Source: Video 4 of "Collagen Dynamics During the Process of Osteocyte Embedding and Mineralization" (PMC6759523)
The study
The authors isolate primary calvarial (skull bone) cells from 7 to 8 day old transgenic mice carrying GFP-tagged type I collagen and a Dmp1-Cre/tdTomato reporter for preosteocytes/osteocytes, and film them for up to two weeks in osteogenic medium (ascorbic acid and beta-glycerophosphate), in which they form bone nodules.

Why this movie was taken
It is the late segment of one long recording of a forming bone nodule, days 8 to 16.7 of culture. Left panel: GFP-collagen, shown in grey, brighter where there is more tagged collagen. Right panel: DIC (transmitted light) of the same field. tdTomato is not shown. Widefield 20x imaging, one image every 30 min, best focus from 5 optical planes, frames aligned afterwards; medium refreshed every 48 h. The clock is in days; scale bar 40 µm. Yellow arrows and text were added by the authors.

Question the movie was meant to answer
What happens to the collagen matrix and to the appearance of the culture in DIC over this late period, and where in the field?

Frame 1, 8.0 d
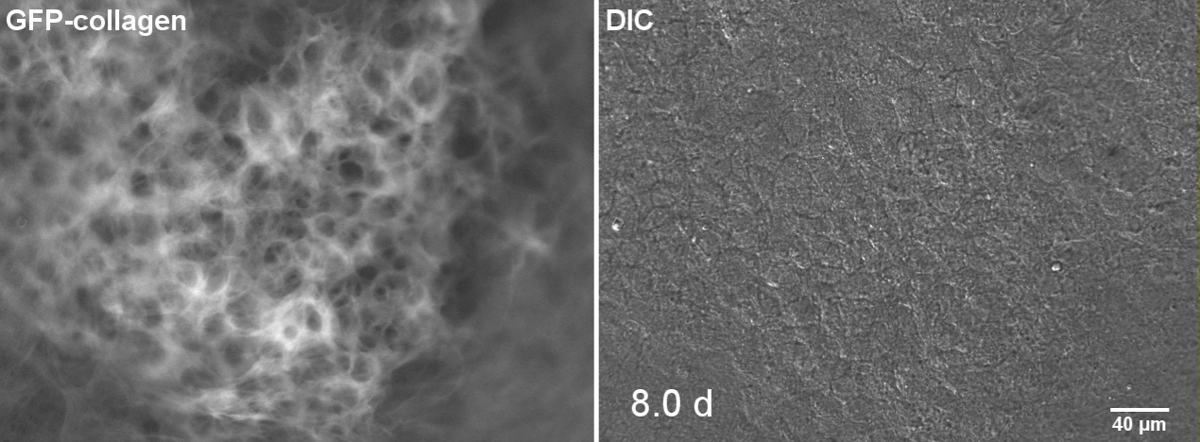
Osteoblast-lineage cells from mouse calvaria are building bone in a dish. They secrete type I procollagen, which ascorbic acid helps them hydroxylate and fold, and it assembles into fibrils outside the cell. Some cells become surrounded by this osteoid and differentiate into osteocytes. Phosphate released from beta-glycerophosphate by alkaline phosphatase then allows mineral to deposit in and around the fibrils. The movie asks how an established matrix changes over the late period, and whether any change in collagen coincides in place and time with a change in the culture's optical texture, as mineralization would be expected to produce.

At day 8 the nodule already has an organized collagen network. GFP-collagen forms bright, interwoven walls around dark spaces roughly 10 to 20 µm across, the right size for cell bodies, so cells have probably laid down matrix around themselves and now sit in lacuna-like pockets. Without tdTomato, I cannot say which are osteocytes. The network ends fairly sharply at one flank, where the neighbouring culture holds only diffuse, weak collagen and an isolated fibrous focus. DIC shows a fine, nearly even texture across both regions, with no dense, refractile mass, so the nodule looks like collagen-rich osteoid with no obvious bulk mineral yet.

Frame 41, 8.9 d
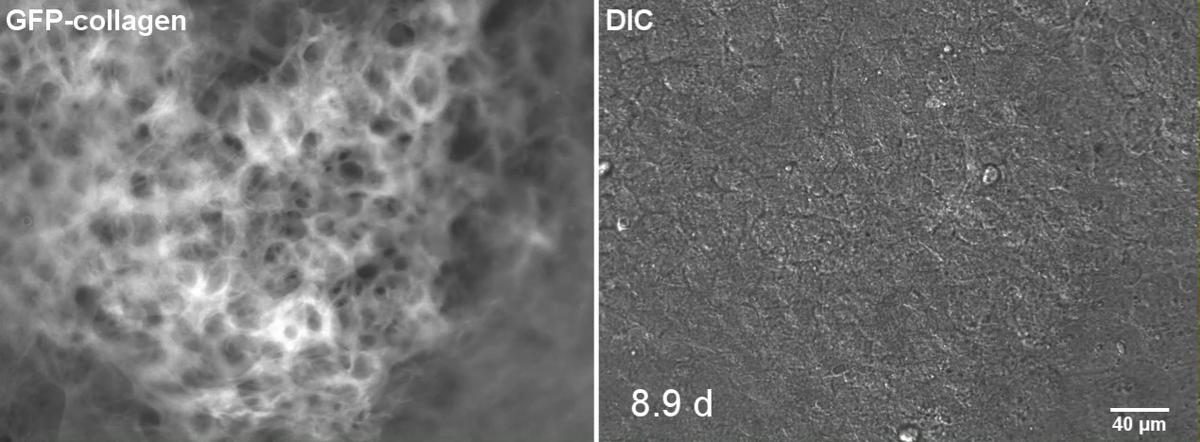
The nodule's collagen scaffold is essentially static over this day. The same lacuna-like pockets keep their positions and outlines, down to the strands crossing individual spaces, and the border with the collagen-poor culture has not advanced. Cells within are therefore held in a stable, probably cross-linked fibril network, with little visible remodelling of their walls. GFP-collagen brightens slowly, by about a tenth of the displayed signal, which fits continued modest deposition but could also be a slow drift. At 8.9 d the walls then turn crisper within one step while the collagen-poor corner dims by about a tenth, so this last change looks like a focus shift or a medium change, not deposition.

The cell layer seen in DIC is livelier. From about 8.5 d, scattered rounded, refractile cells appear and change position or vanish between frames, over both nodule and neighbouring culture. They are probably loosely attached, dividing or dying cells at the surface. In the same step at 8.9 d, small, coarser granular patches become visible over the nodule's interior. They could be early mineral or merely cell debris, and only persistence and spread would favour mineral.

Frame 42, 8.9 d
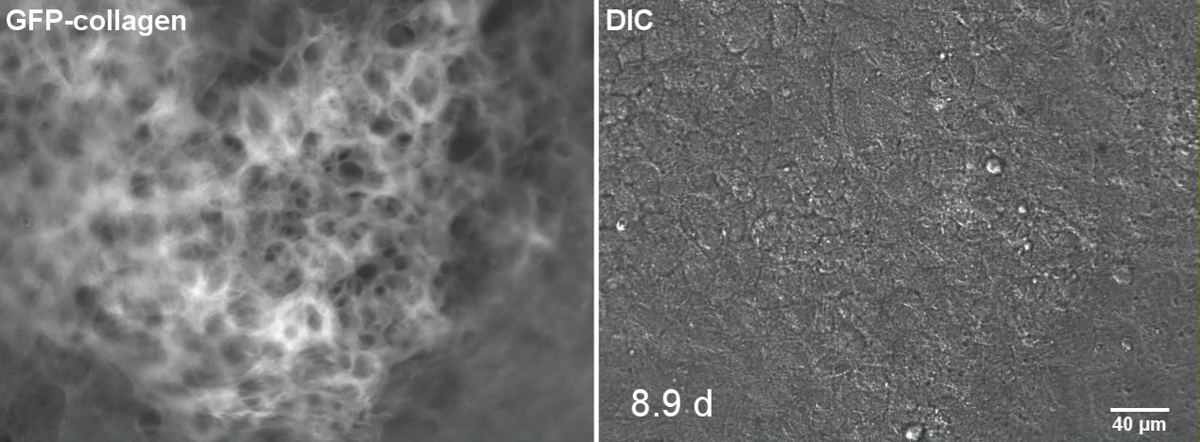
The collagen scaffold holds still over this short step. Each lacuna-like pocket keeps its place and outline, including the strand crossing one of them, so cells neither open nor fill these spaces to a visible degree. GFP-collagen is about 5% dimmer over nodule and flank alike while its structure is unchanged and its walls lose their brief crispness. Matrix loss would probably thin particular walls, so this looks like focus or illumination. It undoes the last sudden brightening, but the signal stays above its level at 8.0 d, so slow earlier deposition remains possible.

The surface cells remain the changeable part. One rounded, refractile cell stays near its earlier position, another at the nodule's far side is gone, and small bright bodies have appeared beside the granular patch, probably rounded cells or debris. That patch persists but has not clearly spread. Cell borders and fine grain show more strongly over much of the nodule, most simply because DIC is focused on a slightly different plane, so this is not yet evidence of mineral.

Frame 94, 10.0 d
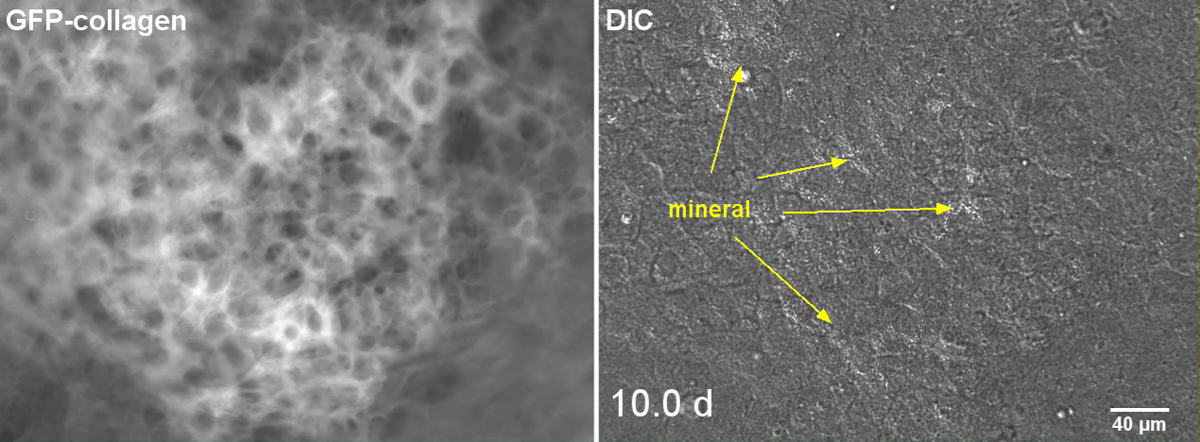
The nodule is starting to mineralize, at separate foci rather than as one front. The granular patch I could not tell from debris at 8.9 d is now better explained as mineral: its coarse, refractile grains stay in place and become more distinct, while rounded cells around it come and go. The authors already label this site as mineral at 8.9 d. It barely spreads for most of a day; a second labelled focus follows at 9.9 d and two more at 10.0 d. All four lie over collagen-rich matrix, none over the collagen-poor flank. Probably phosphate released by alkaline phosphatase is nucleating calcium phosphate where osteoid has matured locally, though collagen density alone does not predict which spots go first.

The collagen walls and pockets largely persist, so early mineral forms without gross remodelling of the scaffold. At the flank, the isolated fibrous focus has become an open, loop-like mesh, probably new assembly or cells rearranging loose fibrils. Cell outlines stand out from about 9.0 to 9.5 d and then fade, through surface rounding or a focus change, not mineral.

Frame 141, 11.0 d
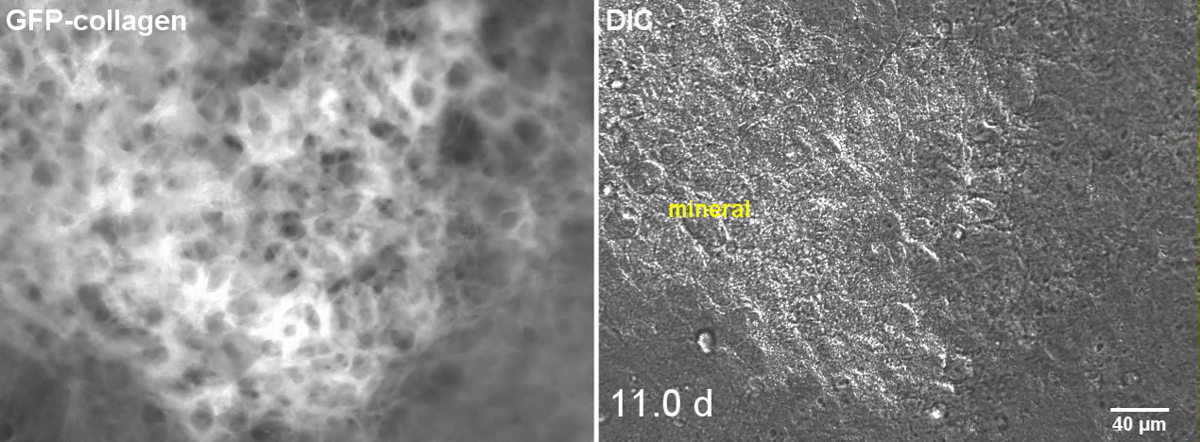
Mineralization now sweeps through the nodule. The foci enlarge in place through 10.3 d, link from about 10.5 d, and by 11.0 d form a nearly continuous coarse, refractile field. Its persistence and growth over about a day make a focus change an unlikely cause.

Mineral stays within collagen-rich matrix, stopping near or somewhat inside the nodule's edge, while the collagen-poor flank stays smooth. Both regions share the same medium, so local control is likely: osteoblast-lineage cells supplying phosphatase activity, and mature osteoid providing nucleation sites. Some collagen-bearing margin remains unmineralized, so collagen alone is not sufficient. Grains outline an oval about the size of a cell, perhaps mineral forming around a lacuna.

GFP-collagen brightens, especially in the nodule's interior, but its walls look hazier. Pockets keep their positions, so the scaffold is not being dismantled. Added collagen could explain this, but so could light scatter by mineral or focus. Rounded cells over the flank again come and go.

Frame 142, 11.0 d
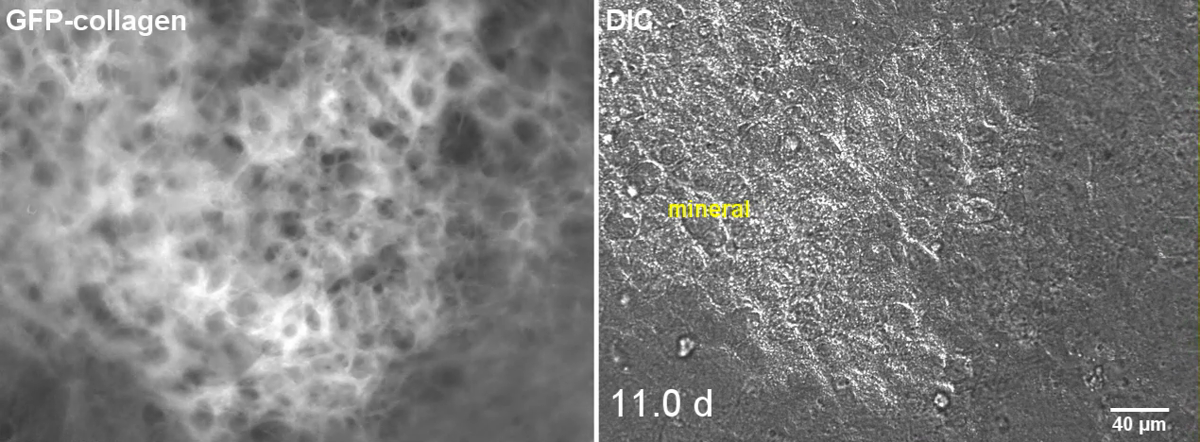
The mineralized nodule holds steady over this short step. Its coarse, refractile field keeps the same extent, the cell-sized oval of grains is still in place, and the collagen-poor flank remains smooth. Mineral growth over hours is too slow to show here, but its stability fits crystals fixed in matrix rather than mobile cells or debris.

GFP-collagen dims by about 7%, in similar proportion over nodule and flank, yet each pocket and the thick strands between pockets stay where they were. Enzymatic breakdown would probably thin or open particular walls, so this is more likely a change in signal than collagen loss. It undoes the sudden last part of the brightening at 11.0 d, when the walls also turned crisper, but the nodule stays brighter than at 10.0 d, so added collagen is still a possible reason for the earlier, gradual part. A similar rise and fall occurred near 8.9 d, about 50 h earlier, so the 48 h medium change might contribute, though focus or illumination could too.

Rounded cells beside the nodule again shift or change shape, and small bodies appear over the flank, consistent with a loose surface population.

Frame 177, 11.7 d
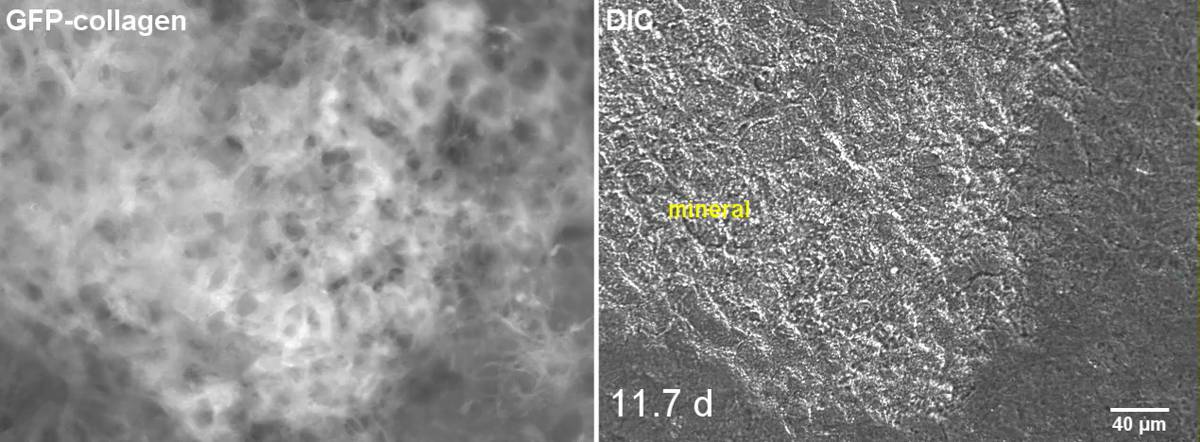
Mineral now fills in the nodule's margins, so the nodule has moved from linking its foci to completing its mineralized field, which grows from about half to two thirds of the view. The coarse, refractile texture strengthens and reaches collagen-bearing edges that were smoother at 11.0 d. By about 11.5 d it meets the flank at a sharp boundary, which afterwards moves out more slowly. The margin I noted as unmineralized was therefore partly just late, probably because its osteoid matured later.

Beyond that boundary, collagen is changing most: GFP-collagen there brightens by about a fifth, against about 5% in the interior. Thin fibres appear in the flank from about 11.1 to 11.2 d. One strand persists from 11.3 d, and by 11.7 d it has been joined by a loose, branching mesh. Cells there are probably assembling or pulling together new fibrils, still without visible mineral. Small GFP-bright bodies shift or vanish between frames, perhaps procollagen-filled cells or collagen fragments carried by cells.

Within the nodule, pockets keep their places but gradually lose contrast. Scatter from mineral, matrix filling or a focal plane nearer the flank fibres could each explain this.

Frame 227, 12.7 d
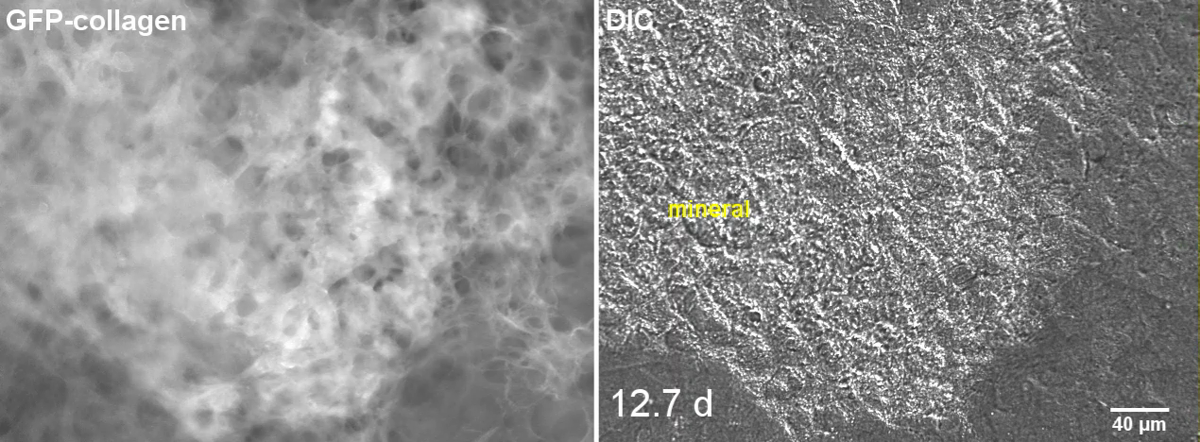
The mineral front keeps moving outward, ever more slowly. From just after 11.7 d, fine grains appear just beyond the middle of the nodule's edge and then coarsen, so mineral gains roughly 20 to 30 µm there, most of it by about 12.2 d. The front advances unevenly. It enters a margin where GFP-collagen forms a hazy mesh, while the adjoining collagen-poor pocket stays smooth. This fits mineral following matrix, probably with crystals spreading from mineralized fibrils into neighbouring osteoid as it matures; the slowing might mean that ready osteoid or free phosphate is running short.

Collagen assembly runs ahead of the front. The loose fibres in the flank persist and thicken into a branching mesh that approaches the nodule, and walls around cell-sized pockets nearby become clearer, though focus may contribute. Most of this newer matrix still lacks coarse mineral, consistent with a maturation delay. A linear ridge running out from the edge also persists from about 12.1 d, as does a fainter, curved one beside the collagen-poor pocket; they may be cell borders or fibre bundles under tension.

Inside the nodule, the larger pockets stay put but blur further, so scatter or matrix filling remain possible.

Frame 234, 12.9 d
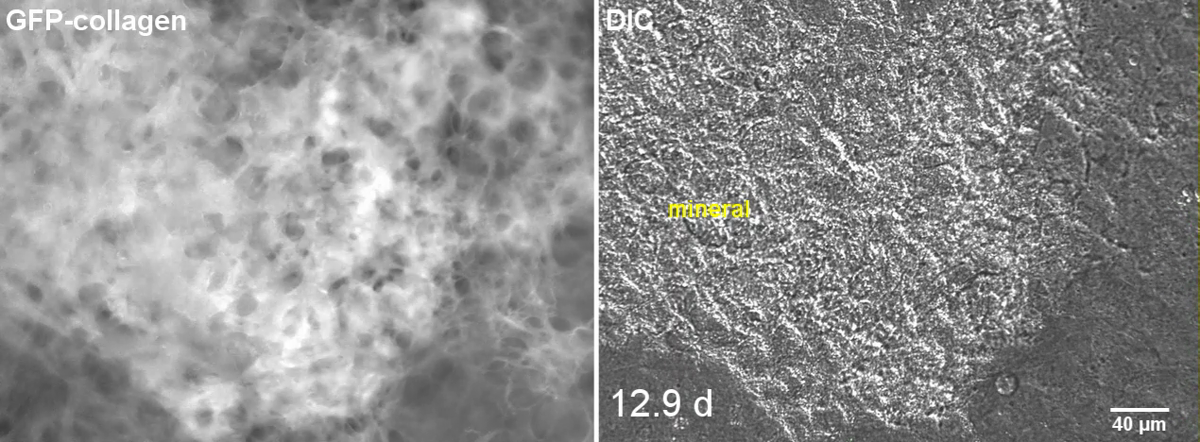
The mineralized nodule and its collagen scaffold essentially hold still over these few hours. The mineral edge does not clearly advance, the linear ridge beyond it remains, and the branching collagen mesh in the flank keeps its shape.

The abrupt change comes at the end. After a brief 3% dip and recovery, GFP-collagen brightens by about 5% across the nodule within one 30 min step, and its walls become crisper while the collagen-poor corner dims. That is too sudden for bulk collagen deposition. The same combination near 8.9 and 11.0 d gives a roughly two-day rhythm, strengthening the link to medium renewal. Fresh medium could relieve acid quenching of GFP and lower a fluorescent background, or handling could shift focus; the movie cannot separate these.

Some pocket rims sharpen as DIC grain softens, so focus probably contributes. Their reappearance argues that those pockets had not simply filled with matrix. A rounded cell and small refractile bodies also appear over the flank, perhaps loosened or redistributed by the same disturbance.

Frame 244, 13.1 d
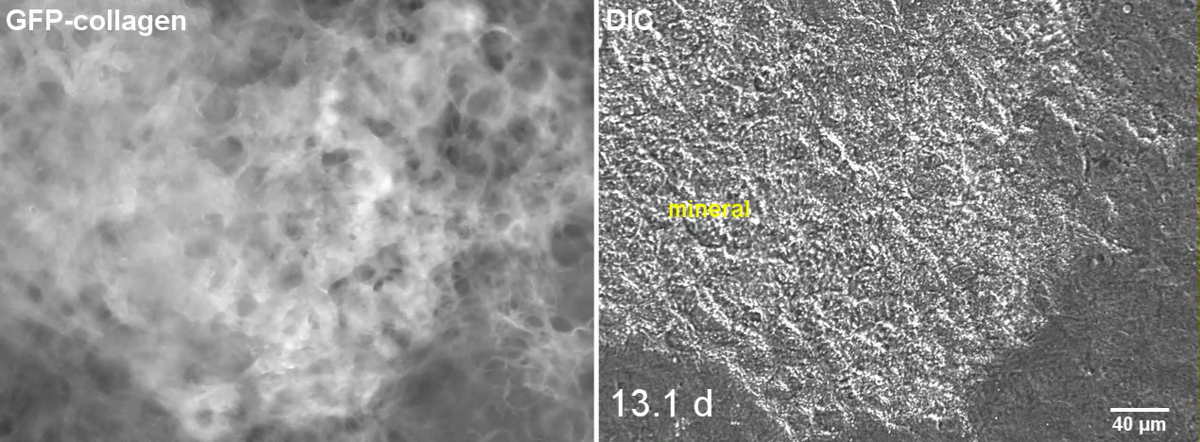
The nodule's mineral is advancing again, in a burst. In the five hours after the 12.9 d jump, coarse grains fill the middle of its edge, thicken the linear ridge and spread into the collagen-bearing upper flank, gaining roughly 4,000 µm², at several times the pace of the hours before. The mineralized interior and the collagen-poor flank keep nearly the same texture, so a focus change is an unlikely cause. The timing suggests that renewed medium restarted crystal growth. In human stromal-cell cultures given beta-glycerophosphate, free phosphate swings with each medium change (PMC3688813), and acid conditions block mineralization by rat osteoblasts (PMC4549203), so fresh phosphate donor or a higher pH are possible triggers, though this is a guess.

The nodule's collagen meanwhile fades back from its jump in brightness, with no sign of matrix loss. GFP-collagen dims quickest over the first hour or so and then more slowly, while pockets and the strands between them keep their places. This fits a disturbance that relaxes, with focus possibly adding to it. The flank's fibre mesh keeps its shape. The rounded cell beside the nodule is gone within one step, and the small refractile bodies shift and then disappear, consistent with loose surface material.

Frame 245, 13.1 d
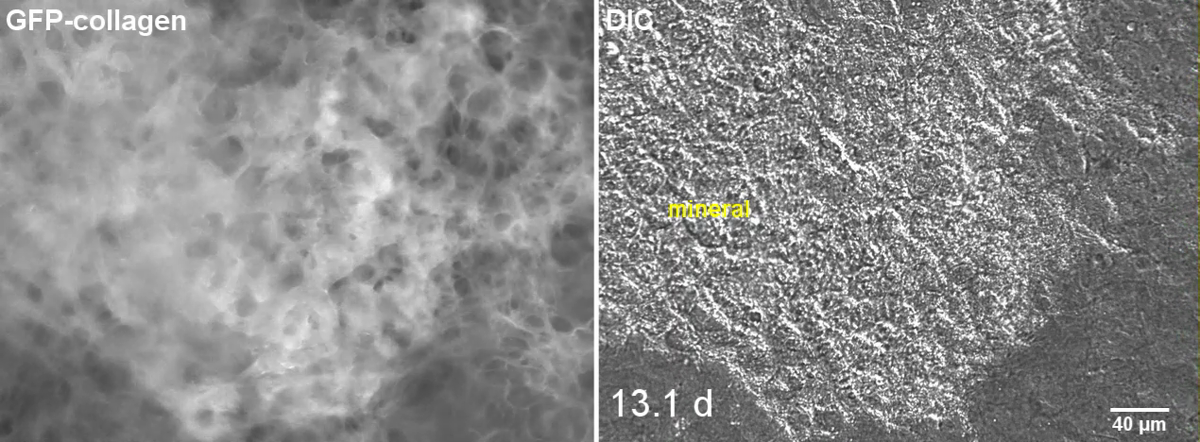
The mineralized nodule and its collagen scaffold do not visibly change structure over this short step, but GFP-collagen drops by about 5% at once, over nodule and flank alike. Individual pockets, including the small elongated ones near the nodule's edge, keep their outlines and the walls between them stay intact. The drop is too abrupt to be the slow tail of the decay that followed the jump at 12.9 d, and too uniform for enzymatic removal of matrix. A small change in focus or illumination fits better, and the pocket rims soften with it.

The mineral keeps its extent, with the edge and the linear ridge beyond it in the same places. Its grain looks slightly softer along the middle of the edge, which also fits focus, because mineral would not recede this fast. The grains gained there since 12.9 d are still in place, as expected of crystals fixed in matrix; one step is too short to show whether the burst continues. The fibre mesh in the lower flank also holds its shape, still without coarse mineral.

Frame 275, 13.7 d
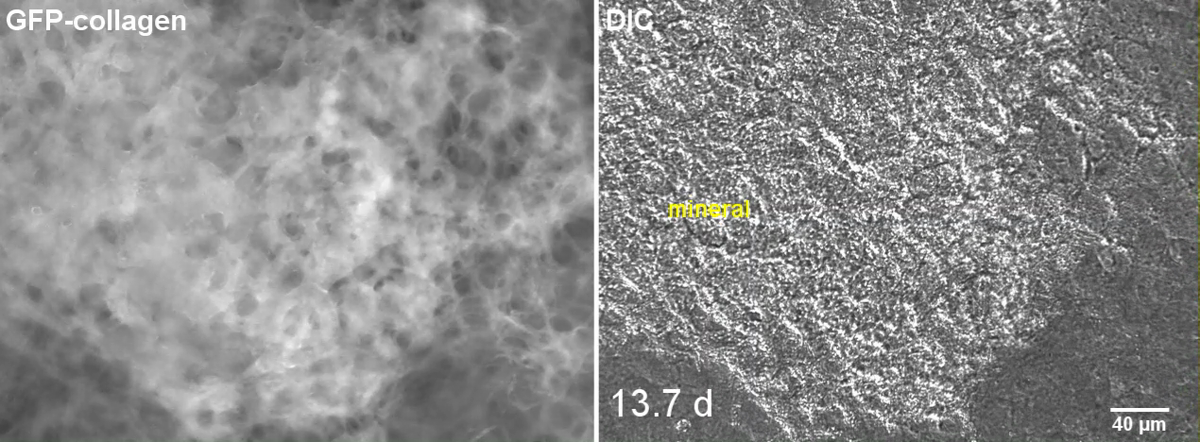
The nodule finishes its burst of mineral growth and then pauses. Grains continue to coarsen along the middle of its edge and in the upper flank until about 13.3 d, adding nearly 2,000 µm² since 13.1 d, and after that the mineralized area stays level. The curved ridge beside the collagen-poor pocket is older, but becomes brighter and persists. The pocket itself remains mostly smooth, as does the flank under the lower fibre mesh. A stop within about half a day of the 12.9 d disturbance fits a supply that runs out, perhaps of phosphate donor, though the nearby mature osteoid may equally have been used up.

GFP-collagen dims further to about 13.4 d, then recovers by some 6% by 13.7 d, while pocket rims sharpen, both inside the nodule and in the neighbouring mesh. The scaffold does not change, so focus or a slow change in the medium probably contributes. The interior pockets therefore remain open rather than filled with matrix. A small rounded structure below the linear ridge's outer end stands out at 13.7 d, where similar bodies lay before about 13.3 d; it changes shape between frames and is probably a cell, not mineral.

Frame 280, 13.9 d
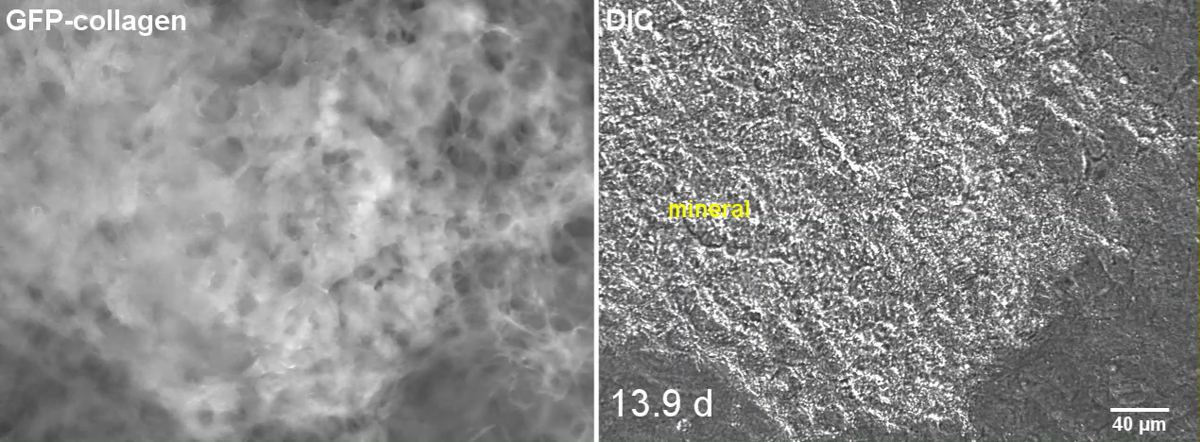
The mineralized nodule and its collagen scaffold do not visibly remodel over these few hours. Cell-sized pockets in the interior keep their positions and outlines, including the short bright strand beside one group of them, so the embedded matrix is still being held rather than digested or rebuilt. GFP-collagen dims by about 6% over the first hour or so and has largely recovered by 13.9 d, over nodule and flank alike, while pocket rims soften in both. Such a shared, reversible change points to focus or illumination, and supports focus as the reason those rims sharpened at 13.7 d.

Mineral keeps its extent. The curved ridge beside the collagen-poor pocket and the linear ridge both persist, as expected of material fixed in matrix, but neither grows, and the lower flank stays smooth. The rounded structure at the linear ridge's outer end changes shape and fades over an hour or two, which argues against mineral and fits a moving surface cell or debris.

